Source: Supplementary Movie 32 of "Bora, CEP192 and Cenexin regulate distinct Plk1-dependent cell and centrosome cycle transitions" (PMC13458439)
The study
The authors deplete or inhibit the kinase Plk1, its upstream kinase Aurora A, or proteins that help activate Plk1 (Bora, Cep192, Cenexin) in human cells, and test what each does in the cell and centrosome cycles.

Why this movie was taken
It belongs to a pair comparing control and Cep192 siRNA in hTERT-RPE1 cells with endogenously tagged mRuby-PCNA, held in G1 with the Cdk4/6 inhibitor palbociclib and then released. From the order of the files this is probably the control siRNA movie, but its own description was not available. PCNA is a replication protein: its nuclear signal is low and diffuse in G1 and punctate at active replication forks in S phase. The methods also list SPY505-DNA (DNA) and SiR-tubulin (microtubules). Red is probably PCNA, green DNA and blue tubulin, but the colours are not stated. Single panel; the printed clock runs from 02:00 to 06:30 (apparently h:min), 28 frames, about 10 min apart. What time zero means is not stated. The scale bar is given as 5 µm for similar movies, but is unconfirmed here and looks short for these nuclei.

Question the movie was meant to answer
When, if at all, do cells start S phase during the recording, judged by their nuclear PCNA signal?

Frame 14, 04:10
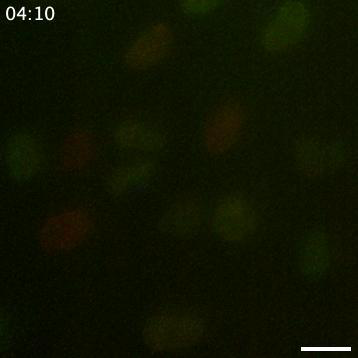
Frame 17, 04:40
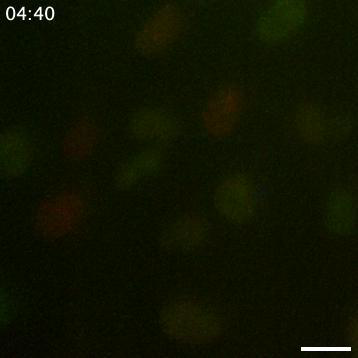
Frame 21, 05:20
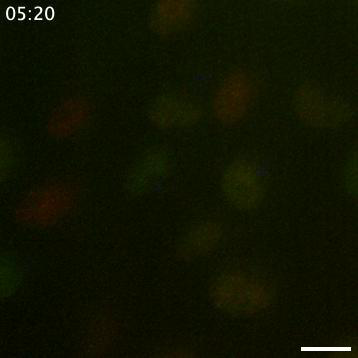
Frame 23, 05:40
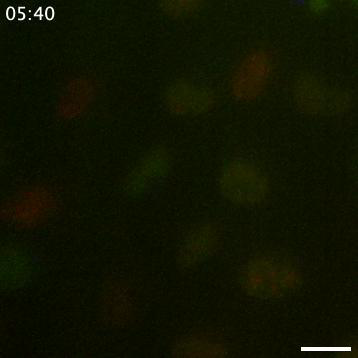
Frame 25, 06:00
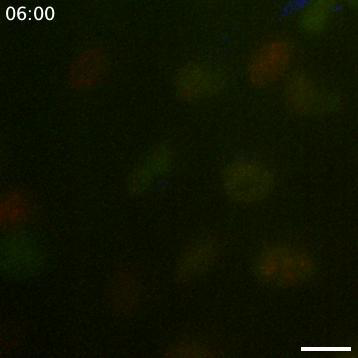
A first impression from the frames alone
Foci and tubulin fade and return over similar intervals, so a focus change may mimic both the end and the start of S phase. Seen: tubulin patches and upper-right PCNA foci are visible up to about 03:40. From 03:50 to about 05:10 both are mostly absent or weak. From about 05:20 to 06:30 foci or patches appear in several nuclei and tubulin becomes clearer beside several. Inference: a shared shift in focal plane could reveal and hide small structures without changing broad nuclear brightness much. Synchronous progress after release could also make several cells turn focal together, and part of the tubulin loss is a labelled cell leaving the field. This is the main threat to the timing read from this movie.

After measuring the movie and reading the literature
Dots vanish and return without shared focus shift
In this control movie the replication dots fade in one cell and later appear in three others, but nuclear outlines stay about equally sharp and the tubulin gap is mostly labelled cells leaving and entering the picture, so a focus change shared by the whole field is unlikely to set the timing.

The worry was that replication foci and microtubule patches vanish and return together, so one change in focal plane could imitate both the end and the start of S phase. The decisive test, the raw z-stack, is not available. One available test went against the cell-cycle reading: fine texture in the DNA channel follows the foci in the nucleus that loses them and in all three that gain them, even after removing linear leakage from red. Movement or flattening of individual nuclei therefore remains possible.

A shift shared by the whole field is a different matter. Foci are lost in one nucleus, at the upper right between 03:40 and 03:50, and gained later in three of eight measurable nuclei, all different cells. The tubulin is not a matching clock. Its loss follows a labelled cell sliding out at the top, and its return begins with another entering. Resident cells gain clear weak tubulin only at 06:10-06:30, about 50 min after foci are clear in the bottom nucleus, which has none. The channel is clipped at zero over about 65% of pixels.

Defocus strong enough to erase the foci should widen nuclear outlines. Outlines were wider in five of nine nuclei at the first transition and four of seven at the second, with mean changes of -0.09 +/- 0.22 and +0.03 +/- 0.29 px. When I blurred only the gap frames by 2 px, the same test gave eight of nine and zero of seven. A 1 px blur escapes detection but would remove only about a third of the foci texture, not the observed 78%. Edge width does not predict foci within cells (mean r 0.00, 11 nuclei). PCNA brightness rose late in seven of eight nuclei while DNA rose little.

Two sister movies agree. In the Cep192 movie one nucleus loses its foci while another gains them, with steady tubulin beside the second. In the DMSO movie one nucleus falls from 14.1 to 0.7 within 30 min as its neighbour climbs from 2.4 to 4.6. That is one pair in each.

What is seen is texture and brightness; S-phase end and start are inferred, with no EdU or mitosis. Foci also vanish for one frame at 02:10, so single-frame onset times are weak.

The paper recorded z-stacks, scored phases by eye and plots control S entry near 6.5 h in Fig. 5H. PCNA granularity rising to the end of S and narrowing in G2 is known for this reporter. What is left is an ordinary quality check: asynchronous cells and traffic at the field edge.

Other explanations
1) Shared focal shift mimics both end and start of S (the candidate): about 4%. For: a field-wide blur of 1 px or less is below detection; DNA texture +0.08 +/- 0.02 late. Against: 2 px excluded; 1 px removes only a third of the foci texture; edge width does not predict foci; tubulin returns 50 min later and in other cells; neighbours change in opposite directions in Movies 29 and 33.
2) Nucleus-by-nucleus z-movement, tilt or flattening contributes to hiding or revealing foci: about 15%. For: green texture follows foci in UR and 3 of 3 gaining nuclei; UR foci vanish in frame 2 and return in frame 3; one nucleus's edge width is too noisy to exclude it. UR also dims in PCNA by 3.0 levels, which the paper's 'brighter in G2' criterion does not predict. Against: UR foci stay low for all 7 measured frames after loss and its DNA brightness holds (+0.45); lower gains mean PCNA +4.6 with DNA +0.3.
3) Compression and other display effects: about 3% as main cause. Frame 1 has noise SD 1.45 against about 1.08 later, so single-frame onset calls are unreliable; this does not explain a ten-frame rise in selected nuclei.
4) Synchronous release accounts for 3 nuclei gaining foci late (part of the main reading) but not for the UR loss.

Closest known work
Nearest, opened: PMC5464964 (passages). Same reporter and cell type (endogenous mRuby-PCNA, RPE-1): granularity rises through S, peaks at its end and is narrow in G2; detecting first foci is hard at low resolution. It does not use tubulin as a focus witness in the passages read. Left as new: only this movie's focus check, a quality control and not biology.
PMC3447815 (opened, passages): HeLa PCNA chromobody, z-projections; end of S is resolution of the last focus. Same transition, different cells and probe.
PMC12580303 (opened, passages): review; low-magnification widefield may miss early-S foci. Same caution, general.
PMC8922273 (opened, passages): RPE1 CDK4/6-inhibitor arrest and release, FUCCI. Same synchronisation, different reporter.
PMC4448323 (not opened, abstract): S-phase staging from PCNA patterns.

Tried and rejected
Whole-frame sharpness is dominated by noise and codec. Single-frame edge fits scatter by about 1 px, so only averages are used. I first put the UR drop in DNA texture down to possible red leakage; linear removal of red did not abolish it, so that excuse is weakened and the local-focus rival kept. My first sister-movie tracking missed the Movie 29 nucleus that loses foci; it was measured in a check. Movie 29 shows PCNA in red and green together, so its green texture is no independent check. Blue maxima near c20/37 and c6 can include neighbours; in Movie 33, tubulin beside the nucleus losing foci varies (5-38) because it touches a labelled neighbour, so steady tubulin is claimed only for the other nucleus. The '5 um' bar makes nuclei about 5 um long, so sizes stay in pixels.

